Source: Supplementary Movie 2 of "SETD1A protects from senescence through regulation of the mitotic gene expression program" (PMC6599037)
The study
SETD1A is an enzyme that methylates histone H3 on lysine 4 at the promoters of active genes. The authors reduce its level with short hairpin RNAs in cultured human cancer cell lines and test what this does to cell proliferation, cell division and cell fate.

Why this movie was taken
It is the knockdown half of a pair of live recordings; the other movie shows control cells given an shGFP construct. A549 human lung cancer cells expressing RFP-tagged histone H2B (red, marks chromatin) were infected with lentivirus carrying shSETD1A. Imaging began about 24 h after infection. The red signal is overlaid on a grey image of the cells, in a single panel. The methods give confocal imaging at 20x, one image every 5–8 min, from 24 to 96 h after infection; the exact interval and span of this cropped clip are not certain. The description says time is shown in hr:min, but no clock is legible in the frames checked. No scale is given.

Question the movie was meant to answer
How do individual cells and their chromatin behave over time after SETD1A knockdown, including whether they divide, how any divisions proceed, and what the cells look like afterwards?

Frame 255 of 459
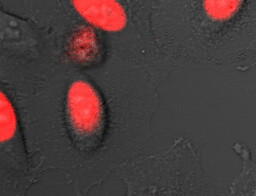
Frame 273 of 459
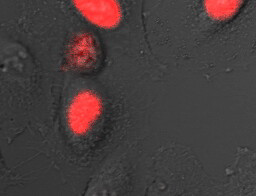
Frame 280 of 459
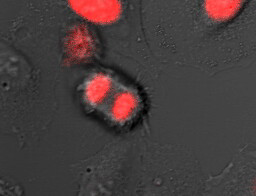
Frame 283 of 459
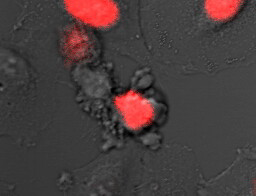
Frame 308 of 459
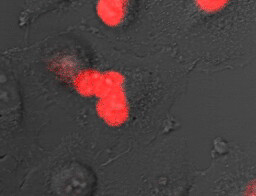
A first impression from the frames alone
Separated chromatin is pumped back and forth through an open furrow. Frames show two similar, well-separated chromatin masses at frame 280. At frame 283 one blebbing lobe has no visible chromatin and the other holds all of it, and by frame 288 some chromatin is back in the emptied lobe. The notes record the opposite imbalance one frame earlier. Established: unbalanced polar actomyosin or poor anillin/RhoA anchoring makes cytokinetic cells oscillate, usually described for cytoplasm and cortex. Inference: cortical pressure here was strong enough to move whole chromosome sets after a normal-looking anaphase. Cytokinesis would then fail through cortical mechanics, not through chromosome attachment. A link to SETD1A is unproven in one cell.

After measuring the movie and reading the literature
Dividing cell swings both chromosome sets side to side
In one SETD1A-depleted cancer cell, two chromosome sets that had separated evenly were swept mostly into one half of the dividing cell, then wholly into the other half, and the division failed, leaving one cell with several nuclei.

The event is real but seen once: 1 of 2 fully visible divisions in the knockdown movie, 0 of about 12 in the control movie, which was decoded at every second frame. Its force and its link to SETD1A are untested; no cortex, spindle or rescue data exist here.

A daughter cell enters its second division normally. It rounds up, forms a plate and separates chromatin into two equal masses at frames 280-281, with a furrow between blebbing halves. At 282 most chromatin lies in the upper-left half, with a knob in the neck. At 283 all of it is in the lower-right half. By 284 about a quarter has returned. The upper-left share reads 0.51, 0.81, 0.00, 0.28.

Projection or focus does not explain this. The empty half is visible in grey while the other mass roughly doubles in area, no frames are duplicated and drift is small. Later the halves hold unequal chromatin joined by a thread, the masses meet by about 305, and one multinucleate cell remains.

Alternating contraction of the two halves is the best reading, about 65%. From 282 to 283 the lower-right half almost doubles its bright area while the upper-left falls by about 30%. Two results count against certainty. The upper-left half shows no measured swelling at 282, though its outline was truncated. Faint chromatin signal lies between the masses at 281, 2.5 grey levels above background and beyond all ten control frames measured; at 280 the signal is stronger but edge bleed is likely. A chromatin bridge may therefore have contributed or led (about 20%), although alone it does not explain the reversal. Spindle-driven movement remains possible. The first reader's claim that cortical mechanics, not chromosome attachment, caused failure is only partly supported, and "open furrow" and repeated pumping overstate it.

The paper calls the movie evidence of mitotic defects. Fig. 4 quantifies micronuclei, misaligned and lagging chromosomes in fixed cells; I found no figure, caption or passage on cytokinesis failure. BIRC5 among the targets is only a lead.

The nearest paper opened, on p120-catenin, already shows oscillating membranes from anaphase onset, failed cytokinesis and binucleation with H2B imaging; anillin mutants do similar things. What is left is whole chromosome sets crossing the furrow both ways, in one SETD1A-depleted cell. I score it as a new case of a known kind, worth recounting in the authors' uncropped recordings.

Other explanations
1. Chromatin bridge or lagging chromatin as the main cause, about 20% (raised after). For: weak midzone red at 280-281 above five controls; threads at 287-304; paper reports lagging chromosomes. Against: very faint at 281, and a bridge alone does not explain mostly-NW then wholly-SE. A bridge plus oscillation is also possible.
2. Spindle-driven movement (rocking spindle or weak central spindle), about 10%. Not testable without tubulin; SE swelling at 283 favours flow.
3. Projection overlap or focus loss, about 3%. Against: the empty lobe is visible while the other mass doubles, and sides swap between frames.
4. Editing or frame artefact or other, about 2%: no duplicates, motion is local.
Separate question, why it happened: SETD1A loss, rare spontaneous failure, phototoxicity, or contact with the faint red rounded neighbour on the NW lobe cannot be told apart from one event. The neighbour was also close at the first division, which separated normally.

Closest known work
Nearest: PMC5192218 (opened). p120-catenin loss gives membrane oscillations from anaphase onset, oscillating RhoA, cytokinesis failure and binucleation, in DIC plus H2B-mCherry movies. Same: timing, oscillation, blebbing, failure. Left as new: both chromosome sets crossing the furrow each way, which the passages read do not describe (its movies were not viewed), and a SETD1A-depleted A549 cell.
PMC5230765 (opened): anillin S635A, oscillating furrows then two nuclei in one cell, H2B time-lapse; chromosome transit not stated in passages read.
PMC3672163 (opened): MKlp2/Aurora B and furrow completion; suggests cortical oscillation as in anillin depletion.
PMC8065111, PMC5691081 (opened): actin balance and furrow stability. PMC6784142 (review, opened): nothing on chromosome transit in passages found.
Not openable: ids tried for remembered anillin-myosin and spindle-rocking papers. From memory, chromosomes crossing the furrow may be described there; a lead only, which lowers novelty.
Search for SETD1A and cytokinesis: no SETD1A paper returned.

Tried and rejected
Duplicate or spliced frames: none. Drift: far smaller than the chromatin movement. Focus loss: occupied mass doubles in area. First lobe outline: leaked, not used; repeat is usable for 281-284 with a box that truncates NW at 282, unreliable at 285-286. "No bridge at 281": withdrawn, since a check finds weak excess signal. Reciprocal swelling both ways: narrowed to the 282-283 step. Edge divisions in the knockdown movie: unscorable. Unequal sister areas in the first knockdown division (509 and 683 px at 48): confounded by the faint red neighbour, not used.

